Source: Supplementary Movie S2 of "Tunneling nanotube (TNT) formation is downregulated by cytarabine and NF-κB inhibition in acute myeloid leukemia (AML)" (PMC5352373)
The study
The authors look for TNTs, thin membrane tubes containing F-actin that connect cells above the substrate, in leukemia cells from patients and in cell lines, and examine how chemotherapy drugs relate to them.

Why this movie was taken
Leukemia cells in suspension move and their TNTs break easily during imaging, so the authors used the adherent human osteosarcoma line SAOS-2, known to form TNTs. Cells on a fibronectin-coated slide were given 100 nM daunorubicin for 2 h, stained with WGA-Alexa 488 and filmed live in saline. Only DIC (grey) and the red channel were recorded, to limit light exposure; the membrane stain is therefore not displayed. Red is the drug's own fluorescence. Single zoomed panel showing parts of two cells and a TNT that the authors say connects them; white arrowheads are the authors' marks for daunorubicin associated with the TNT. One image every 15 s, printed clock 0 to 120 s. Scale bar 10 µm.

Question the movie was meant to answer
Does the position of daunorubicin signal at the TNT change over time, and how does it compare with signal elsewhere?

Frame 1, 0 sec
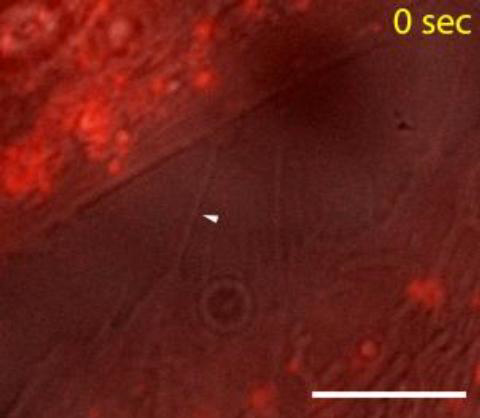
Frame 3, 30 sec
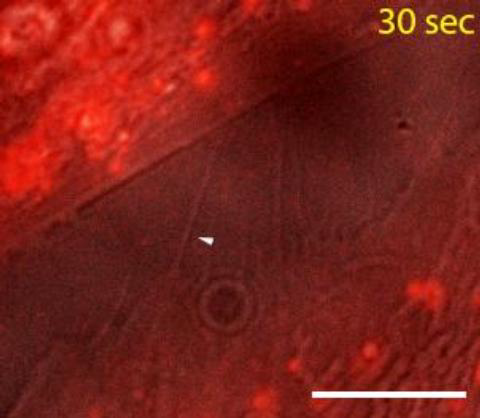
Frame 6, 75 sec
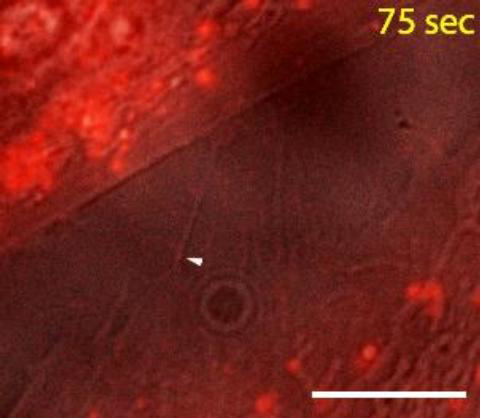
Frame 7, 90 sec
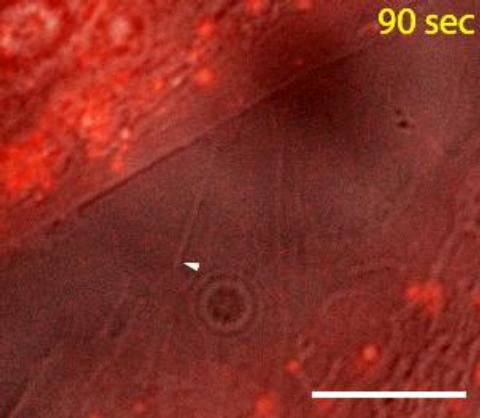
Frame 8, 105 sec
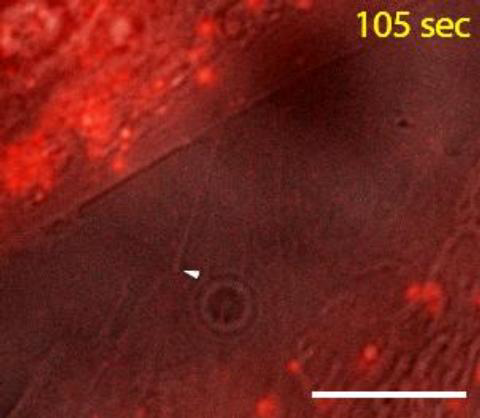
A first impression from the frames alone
Daunorubicin mark moves one way at a speed closer to actin flow than to motor runs. Seen: the authors' mark advances about 4 µm toward the lower cell in 120 s (about 0.035 µm/s, or 2 µm/min) and never reverses, while most drug-filled bodies in both cells stay within a few tenths of a micrometre. Established: kinesin and dynein runs are usually much faster, whereas rearward actin flow in filopodia and cell edges is commonly of the order of a micrometre or a few per minute. Inference: if the tube is a protrusion of the lower cell, drug-bearing material on or in it could be drawn toward that cell's base by rearward actin flow, with no cargo sent by the upper cell. The notes named actin and membrane flow as possible drives but did not propose that the lower cell made the tube and reels material in. The signal is near background, so the track rests on the arrowheads.

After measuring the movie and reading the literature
Faint drug mark creeps along a cell tube
In one movie of one tube between two bone-cancer cells, the authors' marks creep about 4 µm in two minutes, but a faint drug spot is clear under them in only 2 of 9 frames, and nothing shows what moves it or which cell made the tube.

The tests that would decide this could not be run: there is no raw drug channel, actin marker, inhibitor or separate cell label, and no other movie of the drug. Everything here is one tube in one movie.

The first reader saw the authors' arrowheads creep one way along a tube between two SAOS-2 cells and proposed that the lower cell reels drug in by rearward actin flow. The arrowhead measurement is right: 4.17 µm in 120 s, 0.035 µm/s, advancing in 7 of 8 intervals and never reversing. The motion is uneven, with one 1.47 µm jump. Drift does not explain it, and most drug-filled bodies stay within about half a micrometre.

The spot beneath the arrowheads is marginal. It is clear in 2 of 9 frames, 60 and 75 s, and at background at 90 s. In its favour, the marked path beats 225 of 225 off-tube translations, and shuffled times rarely match it (p about 0.002). Against it, five other frames alone give p of 0.1-0.2; an unguided search scores a reversed path almost as high in red-minus-green; and over frames 3-9 fixed sites on the tube score 19.6, no worse than the marked path's 17.9 (summed). Coarse colour compression may contribute. Fig. 7B gives the same impression: a distinct dot at 60-75 s among many similar flecks.

Mechanism is untested. The mean speed matches actin retrograde flow on protrusions, where viruses move at 2.2±0.8 µm/min, but equally HIV Gag at about 0.03 µm/s and vesicles at actin-range speeds in nanotubes. Fifteen-second sampling cannot exclude paused microtubule runs. Which cell made the tube is unknown: its lower end fades before the lower cell, and in another SAOS-2 field one arrowed strand hangs from the upper cell.

The source paper reports transport in a TNT (Fig. 7B, Movie S2), with drug in lysosomes within leukemia-cell TNTs; I found no speed or actin analysis in the passages read. Doxorubicin transfer through TNTs has been filmed elsewhere.

Verdict: arrowhead motion confirmed; a continuously moving drug spot not established; actin flow plausible on speed alone. Slow, actin-range cargo speed in nanotubes is already known, so only a speed estimate for one drug mark remains, and it needs raw data.

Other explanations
1. No single moving spot (about 40%): bright frames at 60-75 s, fixed spots and noise flecks linked by hand-placed arrowheads. For: 2 of 9 clear frames, fixed-site scores, reverse path nearly equal; Fig. 7B is full of similar flecks. Against: full-series shuffle test.

2. The first reader's idea, a tube made by the lower cell reeling drug in by retrograde actin flow (about 10%; a sub-case of the 40% best explanation). For: mean speed only. Against: uneven steps, whereas directed particles on one HPV protrusion share one speed, though pauses occur; possible fixed spots on the same tube (codec not excluded). The key premise is untested: the tube's DIC ridge is traceable at y about 150-280 px and not into the lower cell. In S3, another SAOS-2 field, for 1 of 3 arrowed tubes filopodia reach from the upper cell and a strand hangs from it after the break.

3. Microtubule motor with pauses (about 10%): 15 s sampling cannot exclude it; nothing seen requires it.

4. Whole tube sliding (about 10%): untestable, the tube has no landmarks. Stage drift is excluded as the cause.

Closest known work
Nearest for mechanism: PMC2518865 (opened). HPV-16 on filopodia or retraction fibres moves to the cell body at 2.2±0.8 µm/min (n = 242), with actin retrograde flow 2.5±0.9 µm/min (n = 63), sensitive to cytochalasin D and blebbistatin. Same mean speed; cargo is virus on the outside, not drug in a TNT.

Nearest for nanotubes: PMC6222982 (review, opened). HIV Gag at about 0.03 µm/s in T-cell nanochannels; unidirectional vesicles in PC12 and NRK TNTs at actin-range speed; Env in filopodial bridges.

PMC6013499 (opened): doxorubicin transfer through TNTs, 10-15 min intervals; no speed found in the passages read. PMC11383530 (opened): DiD vesicle crosses a TNT with constant speed and direction. PMC13105407 (opened): myosin II contractility at the shaft base driving actin retrograde flow in TNTs. PMC13237313 and PMC8141658 (opened): no relevant speed in the passages returned.

Left as new: only a speed estimate for daunorubicin marks in one SAOS-2 tube, resting on arrowheads.

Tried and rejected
Unguided best-path search in both time directions with injected-spot control: no unique forward track in red-minus-green. The first, unmasked version was replaced because white arrows disturb the filter. Arrowhead halo: mirror side is at background, which does not fully exclude a halo on the tube side. Drift: rejected. Tracing the tube to its lower anchorage: lost below about y = 280 px. Original TNT organelle-speed paper: two searches did not find it; a review was used. Not done: a significance test corrected for the authors' choice of path.

